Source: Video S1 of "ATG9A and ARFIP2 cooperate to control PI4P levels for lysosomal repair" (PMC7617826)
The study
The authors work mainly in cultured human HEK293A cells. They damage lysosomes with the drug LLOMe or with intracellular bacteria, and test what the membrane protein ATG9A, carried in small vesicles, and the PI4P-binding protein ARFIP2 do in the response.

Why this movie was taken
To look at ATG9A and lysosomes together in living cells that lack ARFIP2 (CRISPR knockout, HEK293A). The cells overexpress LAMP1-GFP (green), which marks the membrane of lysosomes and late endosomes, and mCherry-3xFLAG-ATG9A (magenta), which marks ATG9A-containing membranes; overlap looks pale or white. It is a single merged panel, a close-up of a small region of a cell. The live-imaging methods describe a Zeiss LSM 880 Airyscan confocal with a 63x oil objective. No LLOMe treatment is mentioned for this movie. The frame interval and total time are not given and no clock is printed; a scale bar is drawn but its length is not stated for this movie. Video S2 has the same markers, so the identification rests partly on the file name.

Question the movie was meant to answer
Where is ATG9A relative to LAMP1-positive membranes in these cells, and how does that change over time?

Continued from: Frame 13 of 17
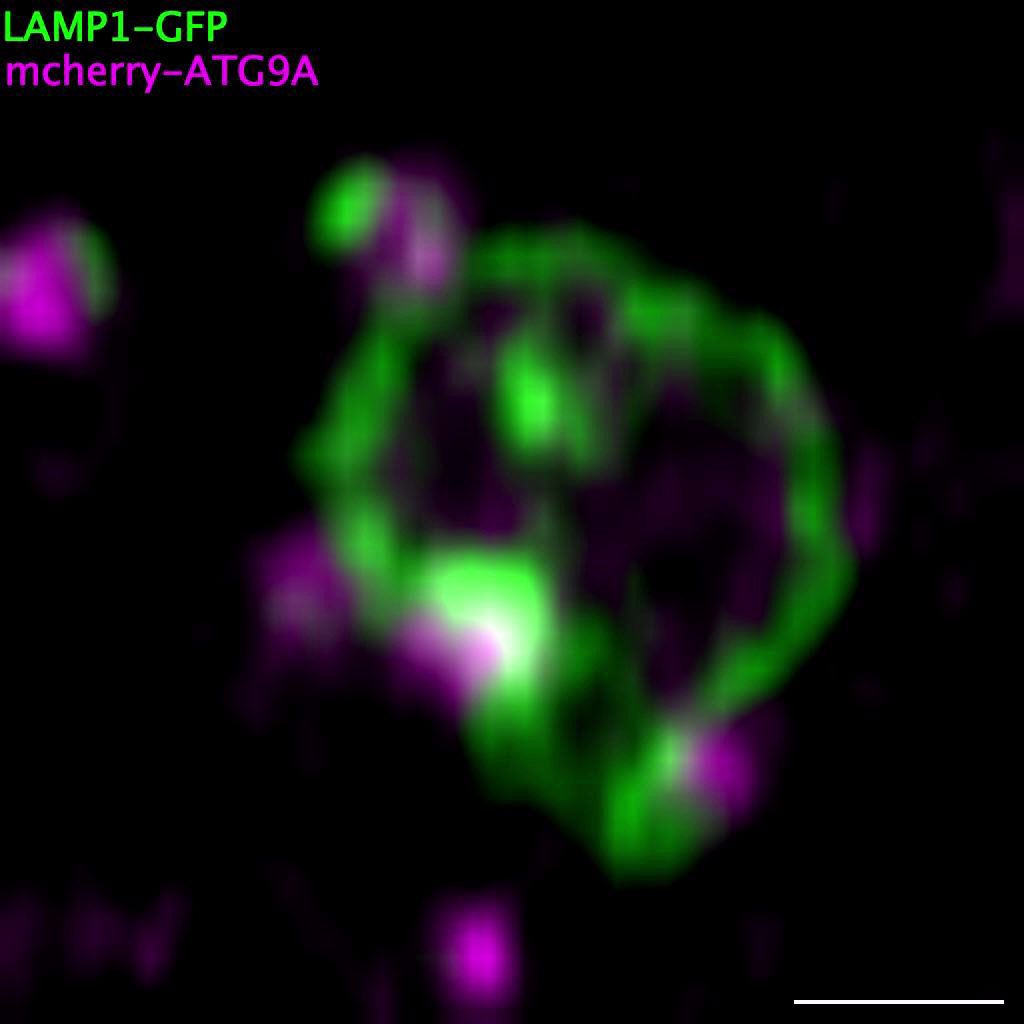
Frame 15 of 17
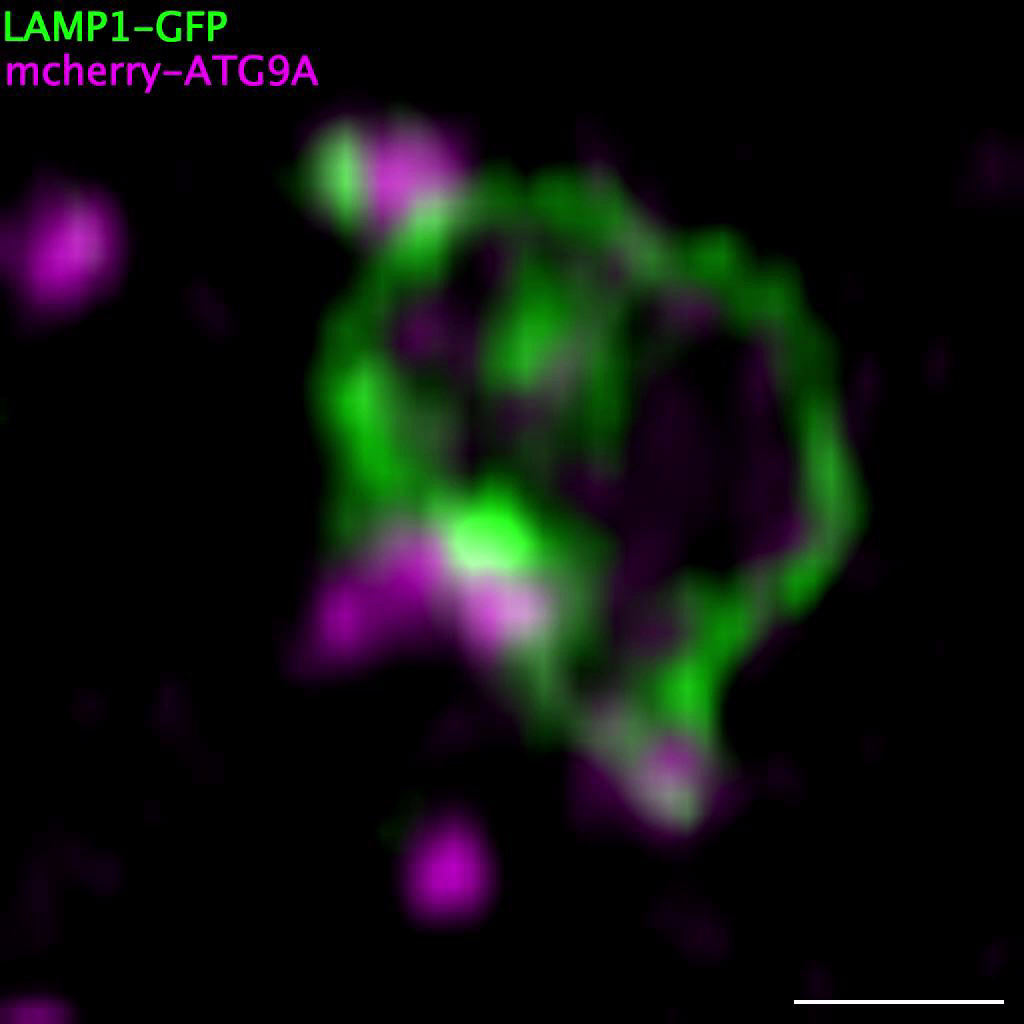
ATG9A redistributes within the lower-left contact. The outer body, dim and apart on the flank, is now a brighter wedge reaching in to meet the LAMP1 domain, and ATG9A runs as one continuous arc from it to the inner body. The wedge gains about as much signal as the inner body loses, and the site total hardly changes, so ATG9A membrane has probably shifted outward or turned within the contact rather than newly arrived, though a change of focus could mimic this. The strong overlap there has come apart into a compact LAMP1 domain with an ATG9A body just outside it, pale mainly where they meet. That favours stacking in depth over stable membrane mixing.

At the top, the ATG9A bridge holds and the small LAMP1 body stays attached on its far side. The whole assembly shifts, but free ATG9A bodies nearby move in broadly the same direction, so this shared motion is weak evidence for a tether; the unbroken contact is the better evidence. At the lower right, ATG9A goes from beside the LAMP1 lobe to lying over its narrowed tip, while the small lumen there is no longer clearly enclosed.

The internal wedge now hangs as two limbs from near the upper rim, strengthening the case for a fold or partition over an isolated organelle.

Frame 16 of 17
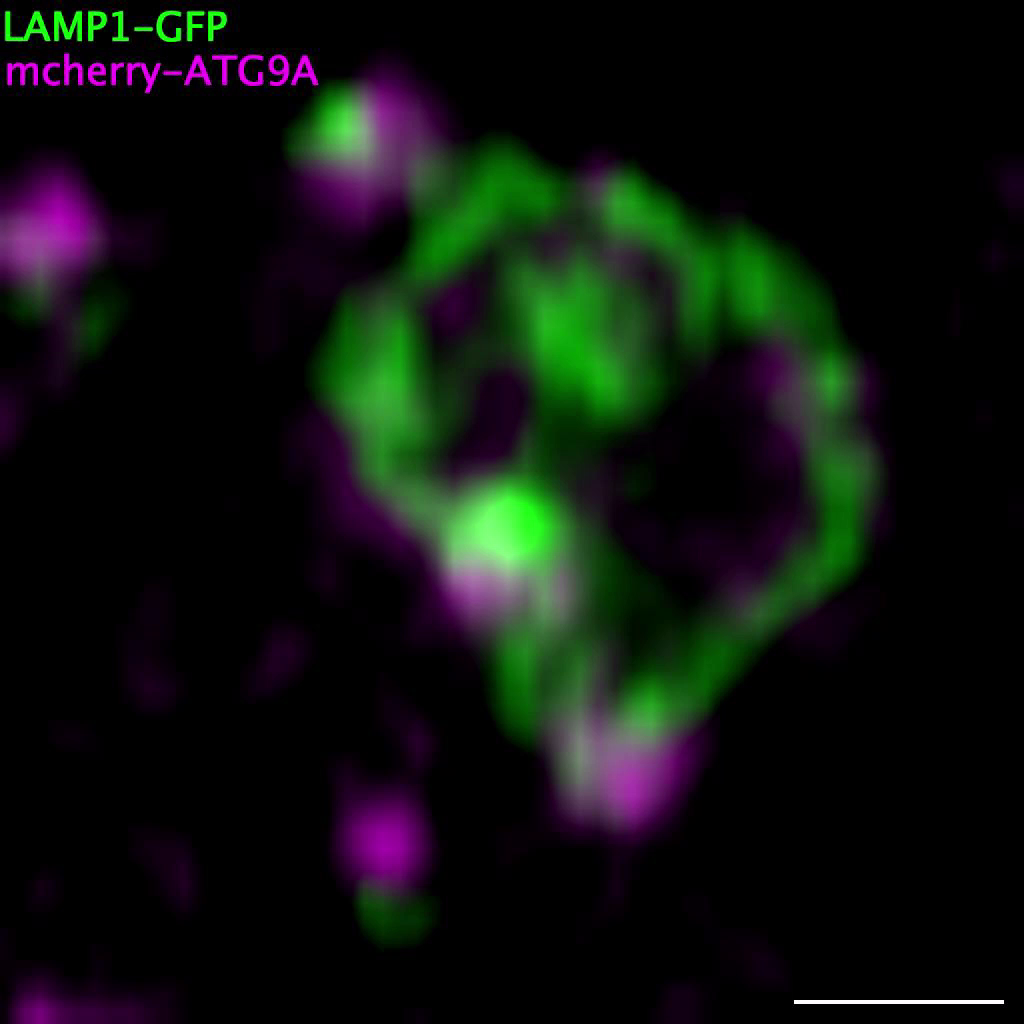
ATG9A loses much of its hold at the lower left: the outer wedge disappears, leaving a faint fringe along the left flank and a dimmer cap under the LAMP1 domain, and the site's ATG9A signal falls by about 40%. One free ATG9A body is almost unchanged, another dims only by a fifth and the lower-right patch brightens, so general loss of ATG9A signal does not explain this. The wedge may have detached, spread along the rim or left focus; no departing body can be followed. Either way, its bright state in the last frame was brief, so this outer contact is less stable than the inner one.

At the top, ATG9A now curves around the small LAMP1 body, and the pair sits farther out, joined to the rim only by a dim bridge. The pair moves outward while the large compartment does not follow, so ATG9A seems tied more firmly to the small body than to the large compartment. At the lower right, ATG9A brightens by about half into a cap where LAMP1 membranes converge.

The free ATG9A body below again carries a LAMP1 cap, supporting recurrent pairing elsewhere. The internal limbs have closed into a broad wedge, consistent with a tilting fold.

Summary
In these ARFIP2-knockout cells, bright ATG9A occupies a few discrete sites on the outside of a LAMP1-positive compartment. Most of the rim has little ATG9A, but a weak signal fills the interior. Times are frame numbers because no interval is given; the 17 frames hold only ten distinct images, since frames 2, 4, 7, 9, 12, 14 and 17 repeat the one before. In frame 1, several ATG9A patches already abut the rim. Three contact regions can be followed to frame 16, though the material in each may exchange unseen. Each contact shifts and changes shape, and its ATG9A signal rises and falls. The lower-left site drops by about 40% at frame 6, peaks at frames 10 and 11, and drops again at frame 16. Its band in frame 10 resolves into two bodies in frame 11 with no loss of signal. This fits tethered endosomes or vesicle clusters better than ATG9A dispersing through the lysosomal membrane, although brief fusion is not excluded. Around frame 13, one ATG9A patch links the compartment to a small LAMP1 body, and the pair sits farther out by frame 16. The compartment also remodels around an internal LAMP1 partition, probably a fold or tightly packed neighbouring organelles, and tapers toward the lower right late on.

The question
The movie answers this partly. ATG9A lies mainly beside LAMP1 membrane, in discrete patches with partial overlap, and also in separate bodies that often touch small LAMP1 structures. Frames 1, 5, 10, 13 and 16 show the sites persisting while their overlap changes. Frames 10 to 11 and 13 to 15 best show that strong overlap is not lasting mixing, because overlap falls while the site's ATG9A signal stays nearly constant. Frame 16 shows probable partial loss from one site while free ATG9A bodies dim little, but no departing body can be followed. ATG9A can therefore contact lysosomes without ARFIP2. The movie cannot show whether ARFIP2 loss changes recruitment, retention or release, because it has no wild-type comparison, time scale or depth information. In Video S2, with the same markers, bright ATG9A patches sit on a LAMP1 ring in only some frames, but its genotype and interval are not stated, so it cannot serve as the control here.

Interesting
1. ATG9A sits between the large compartment and a small LAMP1 body (frames 13 to 16). It could tether two lysosomes or mark a site where one buds from the other. Confidence in the lasting contact is moderate, in a tether low, because much of the shared movement is also seen in nearby free bodies. Fast volumetric imaging and correlative electron microscopy would test for a bridge or neck.

2. Separate ATG9A bodies often carry a small LAMP1 cap (frames 5, 13, 16). They may be mixed endosomes or paired organelles. Confidence in recurrence is moderate, in identity low, as overexpression or sequential channel capture could contribute. Endogenously tagged ATG9A, simultaneous two-channel imaging and endosome markers would help.

3. The brightest ATG9A contact lies at a thick LAMP1 domain near where internal membrane meets the rim (frames 1, 5, 10, 13, 16). ATG9A might favour folded or PI4P-rich membrane, or simply lodge between packed organelles. Confidence is low. A PI4P sensor, PI4-kinase inhibition and wild-type cells would separate these.

4. The weak ATG9A signal inside the compartment (all frames) is many times that just outside. It could be tagged protein being degraded, since mCherry survives lysosomal acid (PMC6961211), or membrane out of plane. Confidence in the signal is moderate, in its origin low. Protease inhibition and an endogenous ATG9A tag would help.

